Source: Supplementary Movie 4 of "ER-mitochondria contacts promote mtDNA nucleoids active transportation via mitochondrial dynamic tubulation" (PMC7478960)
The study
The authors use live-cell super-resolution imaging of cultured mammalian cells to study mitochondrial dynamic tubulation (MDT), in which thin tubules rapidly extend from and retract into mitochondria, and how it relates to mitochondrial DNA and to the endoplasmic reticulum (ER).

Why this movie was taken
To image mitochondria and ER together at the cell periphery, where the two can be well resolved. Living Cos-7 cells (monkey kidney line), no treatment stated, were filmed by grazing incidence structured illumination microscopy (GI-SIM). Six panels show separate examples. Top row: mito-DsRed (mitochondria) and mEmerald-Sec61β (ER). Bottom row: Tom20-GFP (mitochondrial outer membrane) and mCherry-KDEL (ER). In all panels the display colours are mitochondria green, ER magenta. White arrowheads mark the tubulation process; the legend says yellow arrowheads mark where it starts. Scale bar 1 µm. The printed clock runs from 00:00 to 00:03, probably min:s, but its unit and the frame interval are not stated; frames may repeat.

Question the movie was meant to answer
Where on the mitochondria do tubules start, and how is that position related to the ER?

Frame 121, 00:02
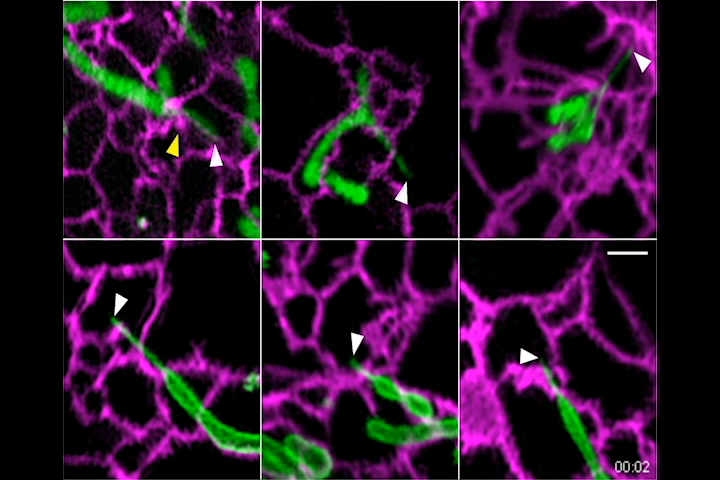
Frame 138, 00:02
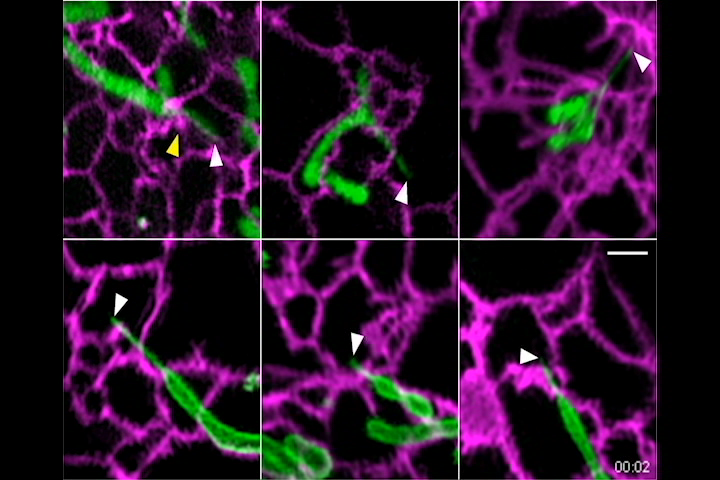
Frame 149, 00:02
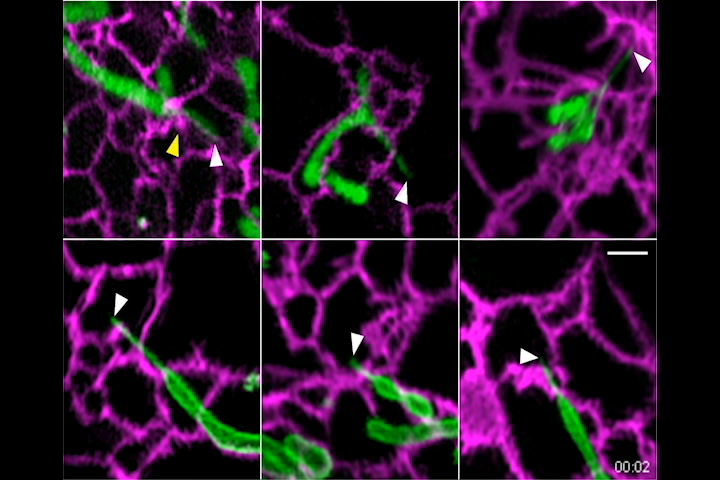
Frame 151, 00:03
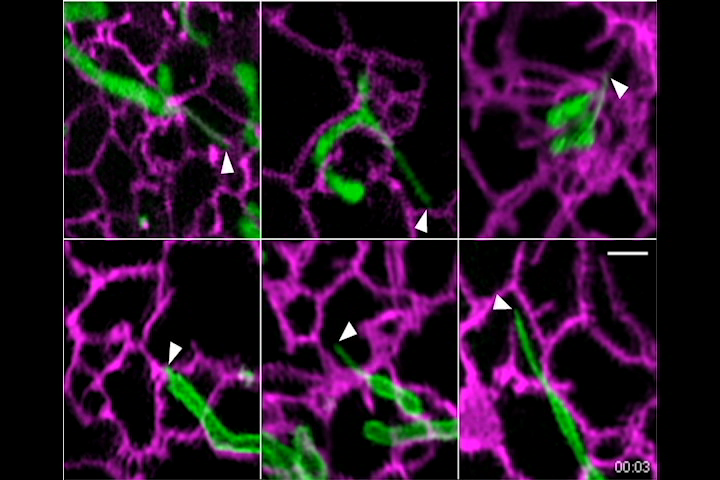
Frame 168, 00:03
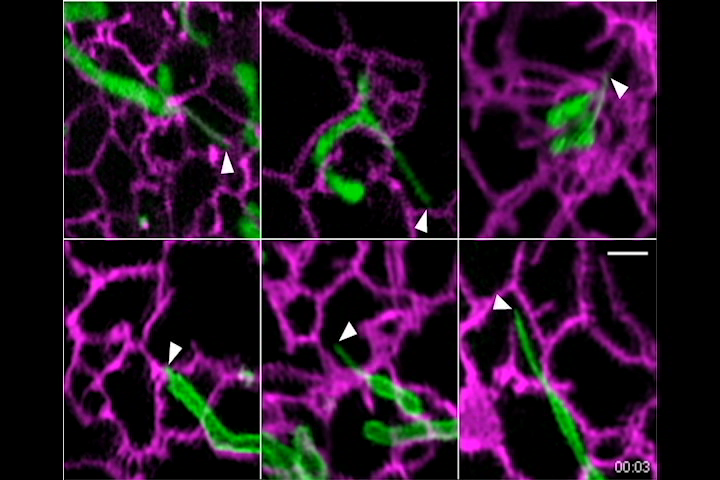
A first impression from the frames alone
An ER strand and a mitochondrial tubule appear together along one path into an ER-poor opening. Seen: at 00:00 and 00:01 there is only a bud past the dense ER patch, and the space ahead holds no matching ER strand. At 00:02 a tubule and a faint Sec61β strand both cross it, and at 00:03 the strand still follows the tubule to its tip, near a brighter ER spot. Known: ER tubules can slide along microtubules or ride with other organelles. Inference: the two organelles may be extruded as a tethered pair, one may pull the other, or both may follow one microtubule. In the other examples the ER mostly does not move with the tips, so this would be a distinct mode.

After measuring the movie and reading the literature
ER strand joins an extending mitochondrial tubule
In one of the six filmed examples, a thin strand of endoplasmic reticulum filled an empty gap within about a second of a mitochondrial tubule crossing it, but the ER signal already reached further than the mitochondrion and joined more ER beyond, so the film does not show which one, if either, pulls the other.

What cannot be tested here comes first. No microtubule or tether is labelled, the exposure order of the two colours was not found in the Methods passages read, and the clearest case is 1 of 6 panels with four real images about 1 s apart. Cause is therefore inference.

The panel shows a mitochondrion touching a dense ER patch. Past the patch a small bud becomes a thin tubule crossing an ER-poor gap. The first reader saw an ER strand appear with it.

The strand is real. Sec61β signal along the path is near background at 00:00 and strong along its length at 00:02 and 00:03 (scores 4, 13, 67, 50). It is not mitochondrial light leaking into the ER channel: a brighter stub in the same panel has zero ER-channel signal and another tubule's free end has almost none. At 00:02 it sits to one side of the tubule, and in a later frame printed only in Fig. 2a it sits on the other side. Few random paths in this panel (0.4-1.8%) gained such a strand, though the event was chosen afterwards.

Other measurements go against the original account. At 00:01 the gap already holds a faint ER patch reaching 9-11 px, about 0.25 µm, beyond the mitochondrial tip in all 9 threshold settings. At 00:02 and 00:03 the ER mostly has no end on the path and runs into far-side ER. These are not two matched free tips. A delay between colour exposures could also produce the small lead.

The best reading, at about 55%, is a shared path from one contact, probably a microtubule; the authors say these tubules are driven by KIF5B along microtubules. The change of side and the diffuse signal at 00:01 count against a single fixed track. Unrelated ER remodelling is the main rival (25%); tethered co-extrusion is less likely (15%).

It does not clearly repeat. Three other Movie 4 tubules have free ends without a strand, two run along or across ER already there, and the Movie 5 tubule skirts dense ER.

The source paper prints the event and uses it only to show that tubules start at ER contacts. Joint movement of a mitochondrial tip and tubular ER was later reported by GI-SIM as hitchhiking, blocked by nocodazole (PMC11318672). What is left as new is one possible case with a thin, fast-extending tubule. Faster imaging with labelled microtubules and alternated channel order would decide.

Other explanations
1. ER remodelling unrelated to the tubule, or a dim pre-existing fold swinging or moving into the thin illuminated layer: about 25%. For: diffuse patch at 00:01 and sheet-like signal under the tubule at 00:02; 0.4-1.8% of random paths do the same; 0 of 5 other panels repeat it. Against: close match in line and second.
2. Tethered co-extrusion or one organelle pulling the other: about 15%. For: nearly superimposed at 00:03 (offset 0-1 px). Against: ER runs beyond the mitochondrial tip at 00:01-00:02; lateral offset changes side. Needs tether loss and faster imaging; neither is available here.
3. Bleed-through or colour-compression artefact: under 5%. Against: stub and free-tubule controls with red near 0, and the lateral offset.

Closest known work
Nearest: PMC11318672 (opened by passages; J Cell Biol 2024). GI-SIM in U2OS cells: mitochondria, including 'tip of mitochondria' (Fig. 3A''), co-move with tubular ER; blocked by nocodazole, promoted by REEP5-MFN1/2, fewer events with Sec61β. Same: mitochondrial tip and ER tubule moving together. Differs: overexpressed REEP5/MFN2, frames every 10 s, mitochondria hitchhiking rather than a thin tubule extending; no thin-tubule case found in the passages read. Left as new: only that the partner is a thin, fast-extending tubule, in one event.
PMC13751628 (opened by passages; abstract): ER-anchored C19orf12 complexes with Miro1 and Kif5b to move mitochondria; no ER strand advancing with a tubule found.
PMC13423487 (abstract only): ER protein ATL2 recruits TRAK1 at contacts.
PMC7478960 (source, opened): MDT starts at ER contacts; ER advance not described.
PMC2922647 and PMC4650629, ids recalled from memory for the ER-sliding and original MDT papers, were not in the open collection and remain untested.

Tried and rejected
Bleed-through and colour compression: tested on the stub and free tubule ends, rejected. Drift: 1 px or less. Repeated frames: confirmed, so four independent images. Chance: random-segment control. Threshold dependence of the ER lead: tested in 9 settings, holds at 00:01 in 9 of 9. Comparing ER and mitochondrial tip speeds: not possible, since the ER has no clear end on the path at 00:02-00:03. Not possible with these files: channel order, microtubule label, tether depletion.

